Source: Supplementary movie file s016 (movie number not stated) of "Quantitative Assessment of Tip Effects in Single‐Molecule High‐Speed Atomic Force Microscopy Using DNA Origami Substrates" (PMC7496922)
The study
The authors use DNA origami carrying biotin to measure whether the rapidly scanned tip of a high-speed atomic force microscope affects protein-ligand binding, at different line rates and set point ratios.

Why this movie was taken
It is one of a series with different scan settings. Cell-free sample: triangular DNA origami on mica in liquid with excess streptavidin, incubated at least 1 h before imaging. Each of the three trapezoids forming a triangle has a single biotin at its centre (monodentate site) and a biotin pair at one corner (bidentate site). No fluorescence: colour shows AFM signal, presumably height, brighter being higher; bound streptavidin appears as small bright spots on the triangles. Single panel, 1 × 1 µm, 512 × 512 pixels, free amplitude 3.3 nm. Printed clock 12 to 601 s, about 12.8 s per frame, which suggests a 40 Hz line rate; the set point ratio (0.7, 0.8 or 0.9) is unsure. Scale bar 200 nm.

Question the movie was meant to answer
Does streptavidin occupancy of the single-biotin and paired-biotin sites change or stay the same during continuous scanning, and do the two site types differ?

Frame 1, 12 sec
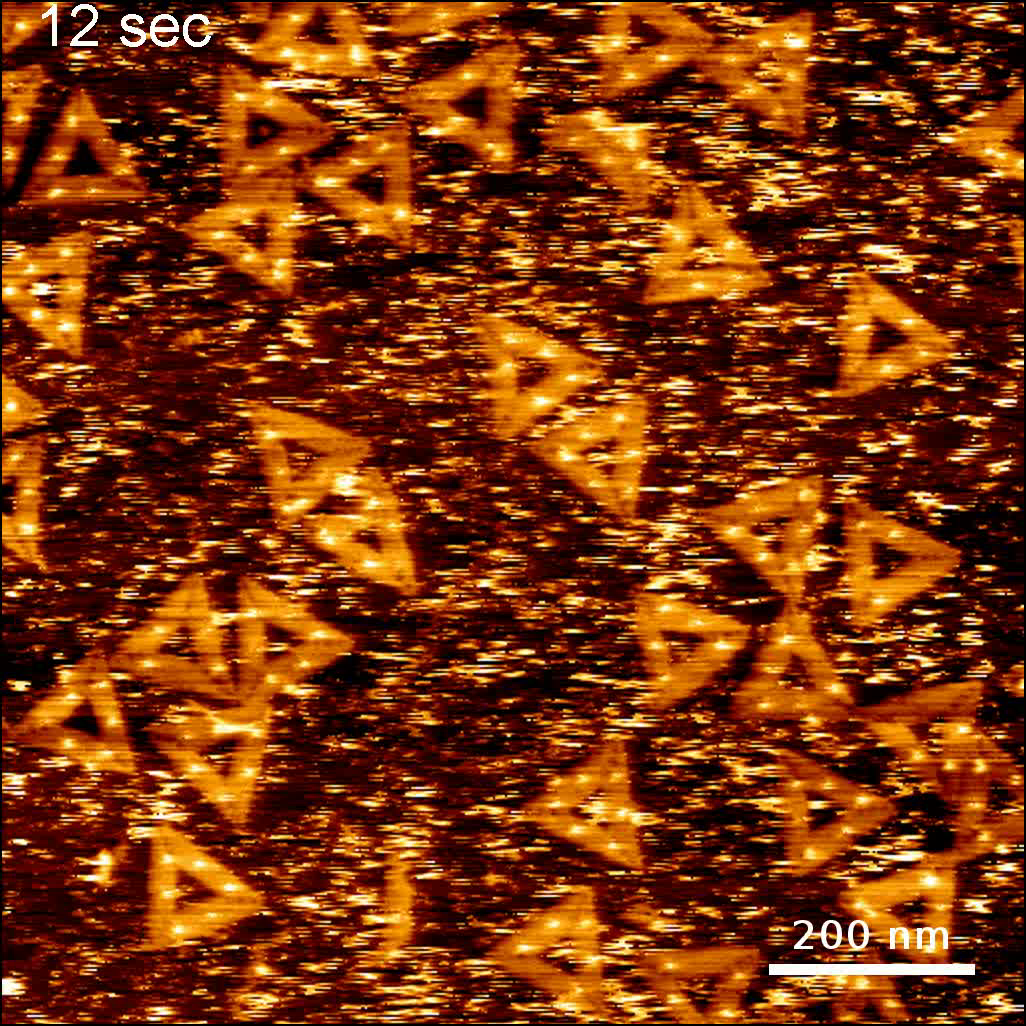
Each DNA origami triangle here is a flat platform of three trapezoids offering streptavidin up to six binding places: a single biotin at the centre of each trapezoid and a biotin pair at one of its corners. Streptavidin is a tetramer about 5 nm across with four biotin pockets. Elsewhere its bond to free biotin lasts about ten days (PMC11475364), so spontaneous release within ten minutes should be rare. One tetramer can hold both biotins of a pair, so losing one bond need not free it, and the open pocket can rebind. The experiment asks whether repeated tip contacts speed up release, chiefly at the single-biotin sites, and whether free streptavidin refills emptied ones.

After incubation the sites already look largely occupied: most intact triangles carry several compact bright spots along their arms and near their corners, though some expected positions look empty or unresolved. The bare mica between them is covered with short streaks, one or a few scan lines high, probably excess streptavidin that adsorbs weakly and moves, or is pushed, between line passes. The triangles hold their outlines, so they lie flat on the mica, but one frame cannot show how firmly; some touch or overlap and a lone bar looks like a fragment. This is the starting state; one frame cannot show exchange.

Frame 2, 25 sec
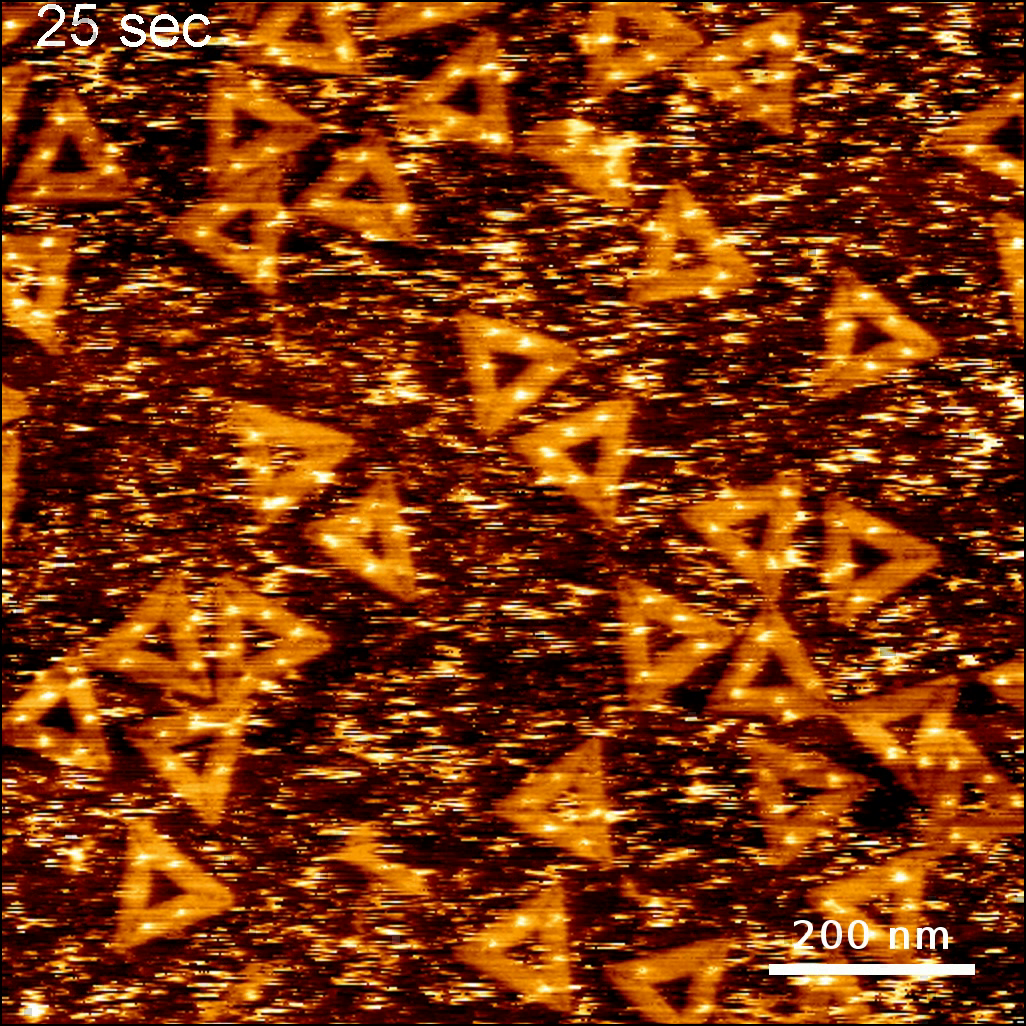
Most bound streptavidin stays put over this one frame interval, while some of the origami beneath it moves. In the cluster of triangles meeting corner to corner, the clearest spots reappear at matching places on the arms, as expected for biotin-streptavidin bonds lasting far longer than 13 s. One triangle of that cluster shows extra spots along its left arm and base; these could be new binding, or bound protein resolved better on this pass, so I would not yet count them as exchange.

The triangles are not all firmly held: beyond the shared drift of the field, one upper-left triangle has rotated by about 20°, two triangles that touched near mid-field and two left of centre have separated, and the bar-like fragment has turned. Their hold on mica is probably weak enough for tip pushing or thermal motion to shift them. Sites must therefore be followed relative to each triangle. The streaks between triangles are rearranged again, consistent with mobile, loosely adsorbed streptavidin.

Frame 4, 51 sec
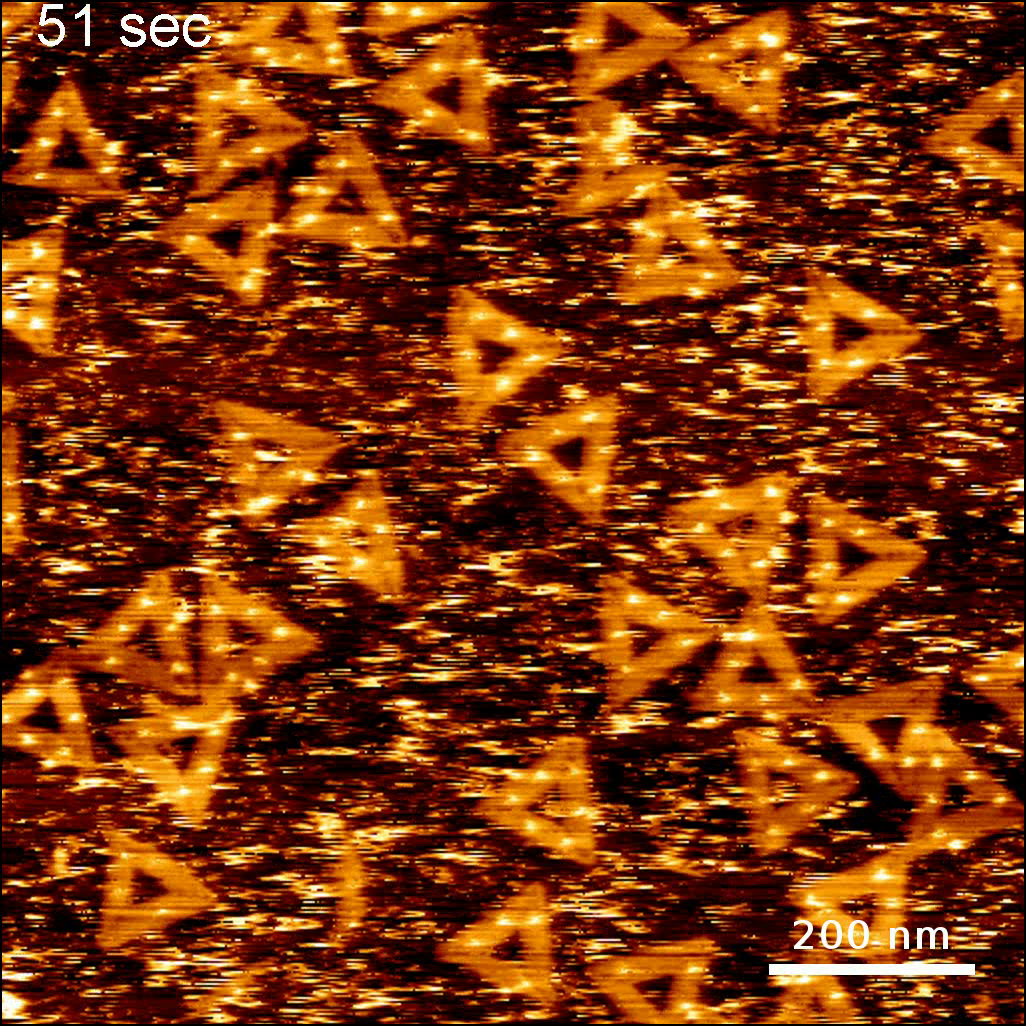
Bound streptavidin mostly keeps its places over these 26 s, while the origami continue to move. The two triangles near mid-field, which separated earlier, carry their clearest spots at the same relative positions on their arms, so I see no clear release or refilling there and nothing yet that separates single-biotin from paired-biotin sites. Some spots change in sharpness, but a site must stay empty over several passes to count as a loss.

The largest change is in the misshapen origami above and between the other triangles. It changes from a compact wedge to a longer form, and an arm-like part now touches the apex of the triangle below. It is probably a damaged or partly folded triangle, loosely held and opened or pushed by tip or thermal motion; its bright patch may be clustered streptavidin. The bar-like fragment also turns again, and two upper-left triangles that were touching now have a gap between them. Weak anchoring to mica thus looks more labile than streptavidin-biotin binding.

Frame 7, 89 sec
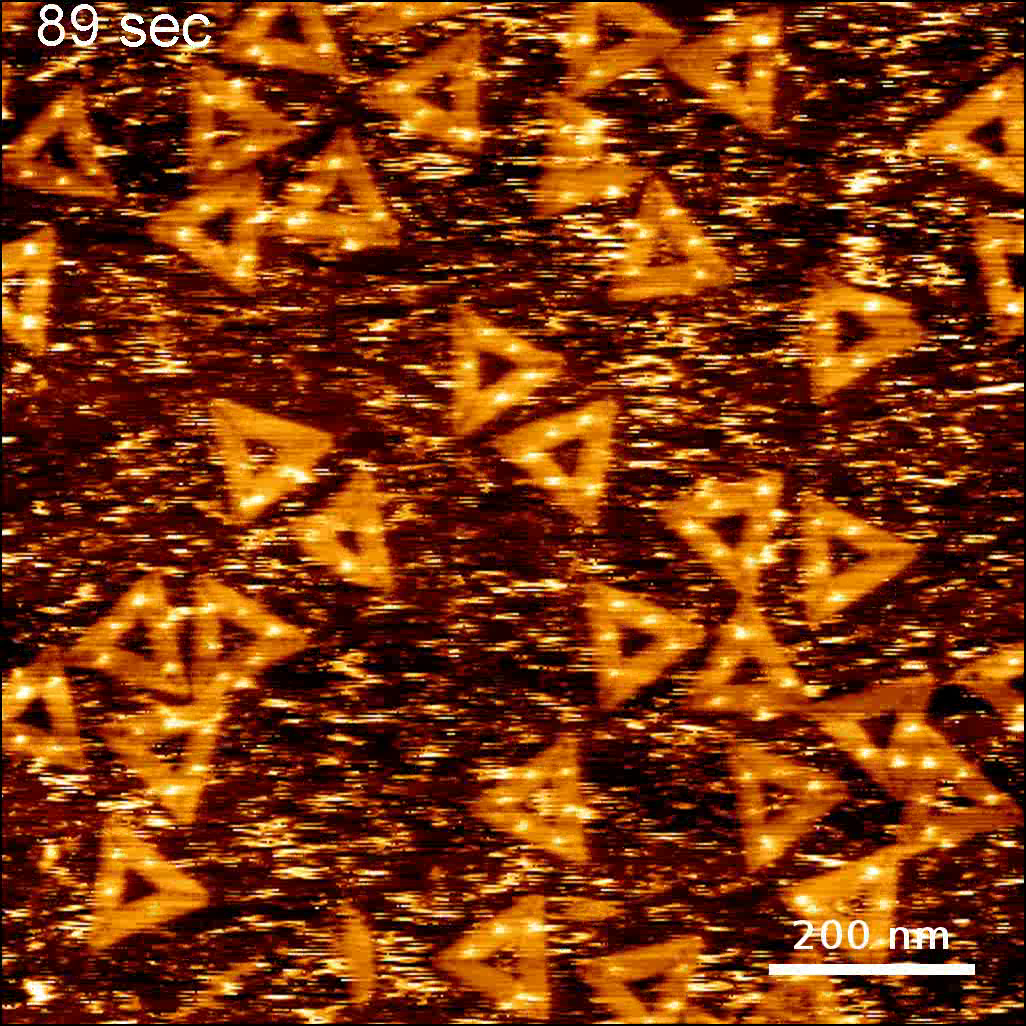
Streptavidin binding remains broadly stable over these 38 s, but one site does empty. On the right-pointing triangle left of centre, the spot near the upper end of the upright arm, where a biotin pair should lie, is clear at first but missing by 77 s and still missing at 89 s. Its other spots stay, so this is probably a real release, though two or three passes cannot exclude poor detection. On the right-pointing triangle of the corner-to-corner cluster, several spots faded on one pass but are clear again now, so I read that as flicker rather than release, though quick refilling cannot be excluded. The triangle below and left of it keeps its spots on the upright arm.

The two triangles left of centre have lost most of the bright streaks that cluttered their openings or edges, while most compact spots on their arms remain. This is probably weakly held streptavidin moving away, in contrast to specifically bound protein.

The origami keep shifting: the mid-field pair moved together, touched and now lies just apart, the bar-like fragment jumped tens of nanometres, and the misshapen origami compacted, then drew off its neighbour's apex. Its reversible shape change suggests a flexible, poorly anchored structure rather than progressive breakage.

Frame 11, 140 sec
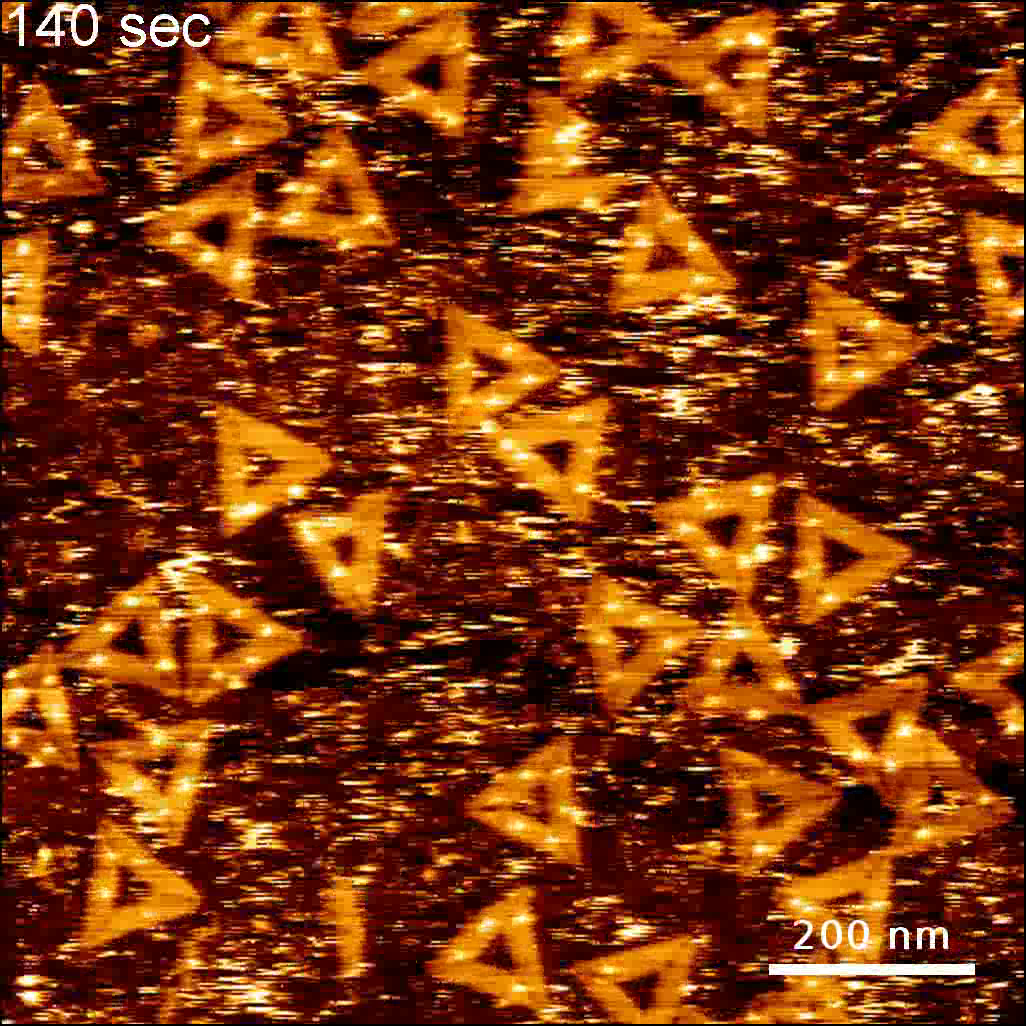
The origami platforms keep rotating and sliding while their streptavidin largely stays bound, so DNA-mica adhesion still yields before biotin-streptavidin. The isolated right-pointing triangle in the upper right turns about 30° over several passes until a corner points up, then faces right again by 140 s. This is most simply a reversal, as expected for a platform held by weak ion-bridged contacts and jostled thermally or by the tip. Its spots fade before several reappear, so I would not count release. Because its three arms are alike, a larger turn between passes could hide which arm is which.

A clearer case of release lies on the right-pointing triangle below the corner-to-corner cluster. The strong spot at one corner site, where a biotin pair should sit, is present on every pass until 115 s but gone at 128 s and 140 s. A pair can therefore empty too, whether by losing both bonds or because only one was made.

The triangle below the left-of-centre one holds its orientation until 128 s, then swings by about 20° to point downward. The mid-field pair touches again, and two neighbours at lower left close edge to edge as the triangle beneath draws away. The triangle under the misshapen origami meets it and then separates, yet keeps its main spots, arguing that such contacts do not strip streptavidin.

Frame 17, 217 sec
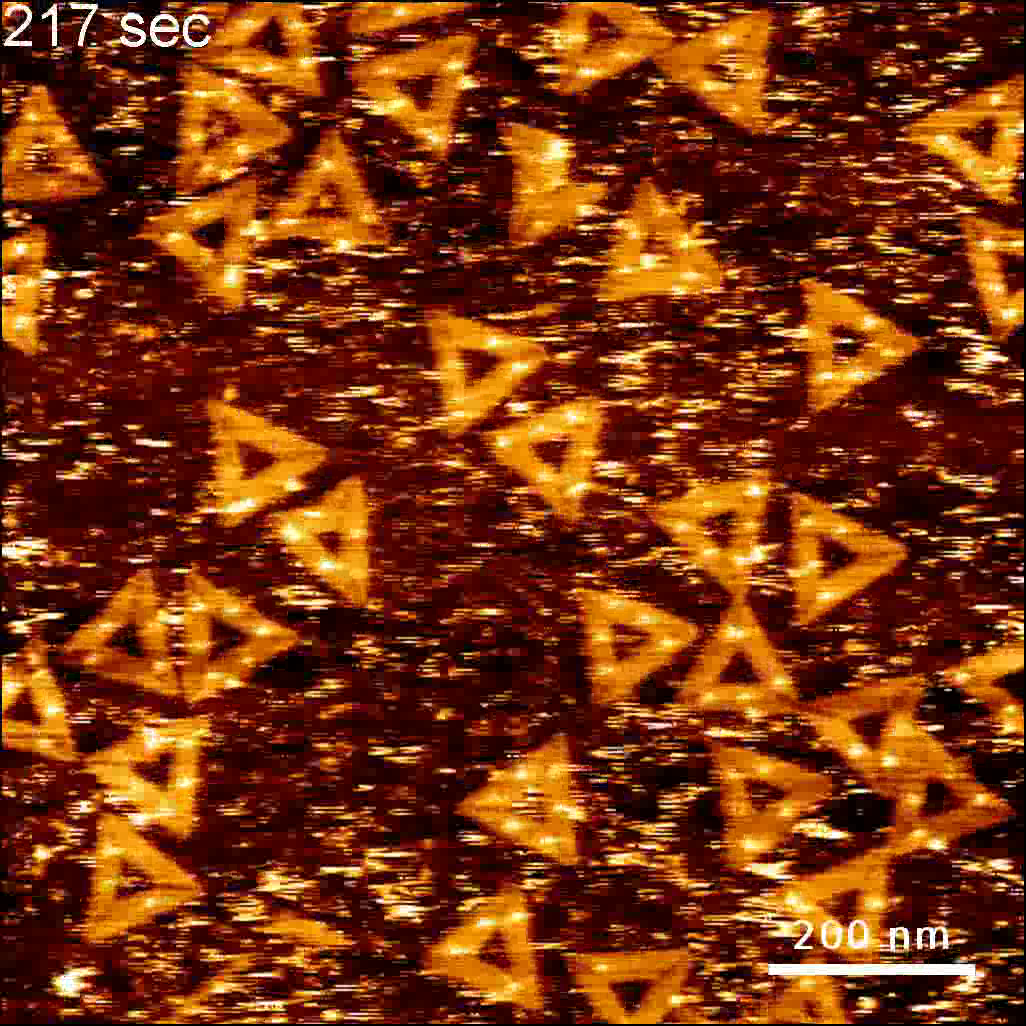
Streptavidin still largely holds its sites over these 77 s, while weakly anchored DNA keeps moving. On the right-pointing triangle of the lower cluster, clear spots recur at matching arm positions. On the upward-pointing one beside it, the spot at the centre of the left arm, a single-biotin position, is missing from about 153 s and has not returned by 217 s, so it has probably been released. The corner site that emptied on the triangle below stays empty as well. Most other spots that fade on single passes return.

The bar-like fragment stays roughly upright until 192 s, then swings by more than 50° to lie obliquely across the scan lines by 204 s and remains so. Its small footprint probably gives it few ion-bridged contacts with mica, so a tip push or thermal motion could turn it in one step. The mid-field pair stays close until 179 s, then separates, and the two lower-left neighbours part again, so these contacts are reversible rather than fused. The misshapen origami changes from a broad-based wedge to a notched form by 179 s and largely keeps it, consistent with a flexible, partly folded platform.

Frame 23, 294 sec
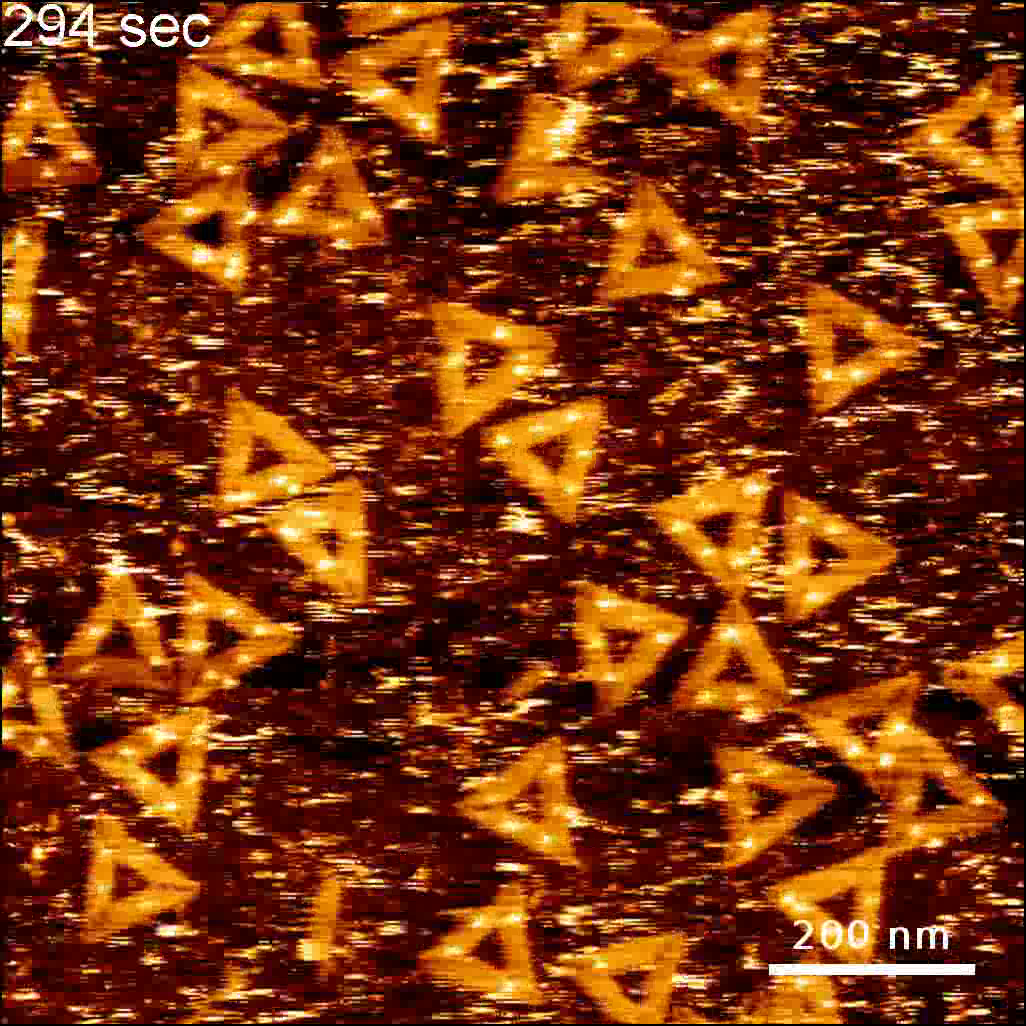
Streptavidin stays bound at most sites, but one single-biotin site empties while the platforms keep shifting. On the isolated left-pointing triangle below mid-field, the spot at the centre of the upper arm is clear at 243 s, gone at 256 s and still absent at 294 s, while its neighbours on the same triangle persist. This looks like release without refilling rather than flicker. Its right-pointing neighbour above keeps its clear spots. Weaker spots elsewhere still come and go between passes.

The left triangle of the lower-left pair turns from pointing left to pointing up by 230 s and goes on turning, about 25° in all by 268–281 s, then swings back part of the way by 294 s. The left-of-centre triangle also turns by about 12° at 268 s. The bar-like fragment lies obliquely until 256 s but stands upright from 268 s, so its earlier swing was reversible. By 281 s the misshapen origami changes from its notched form to one with a flat base, consistent with loose, flexible DNA.

A faint, short oblique object appears between mid-field triangles by 256 s and persists. It is probably a small DNA piece or streptavidin aggregate landing on mica; no neighbouring triangle has visibly lost an arm.

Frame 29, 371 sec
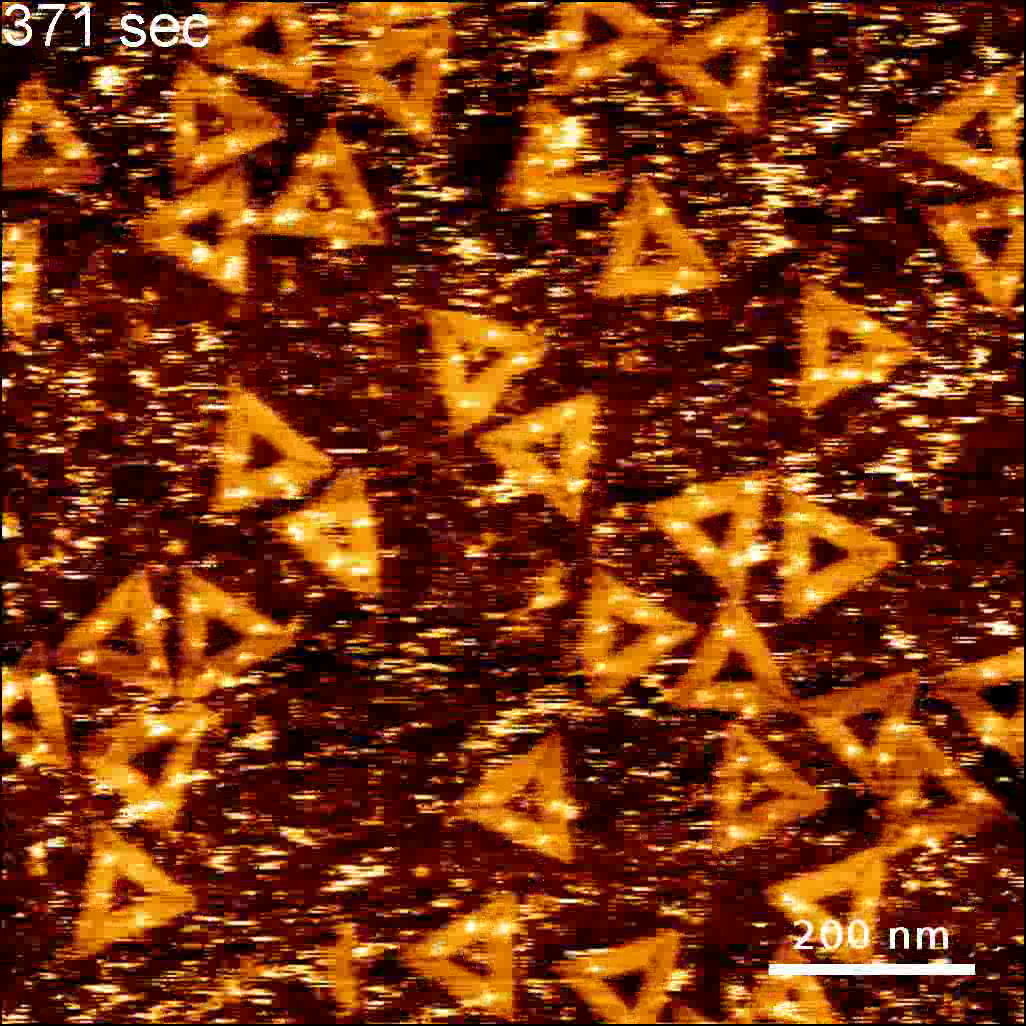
Streptavidin continues to leave a few sites while most stay filled and the DNA platforms yield at the mica. The isolated left-pointing triangle below mid-field, already missing the spot at the centre of its upper arm, also loses the one near the upper end of its upright arm at 345 s; this corner position, where a biotin pair should lie, is still empty at 371 s. On the triangle beneath the misshapen origami, the central spot of the right arm fades by 345–358 s, while the spot near that arm's upper end, weak since about 294 s, is bright again by 358 s, which suggests refilling. On the right-pointing triangle of the corner-to-corner cluster, clear spots recur on the same arms.

The left triangle of the lower-left pair turns back by 320 s to lie edge to edge with its neighbour, then holds there, perhaps because the neighbour limits its rotation. The upper mid-field triangle tips about 10° further toward corner-down by 358 s and stays tipped at 371 s.

Loose streptavidin probably gathers on the triangle beneath the lower-left pair, where streaks blur its arms by 371 s; this masks sites rather than showing new binding.

The oblique object leaves its place by about 332 s. A patch nearby at 358–371 s could be the same piece, moved, or new adsorption.

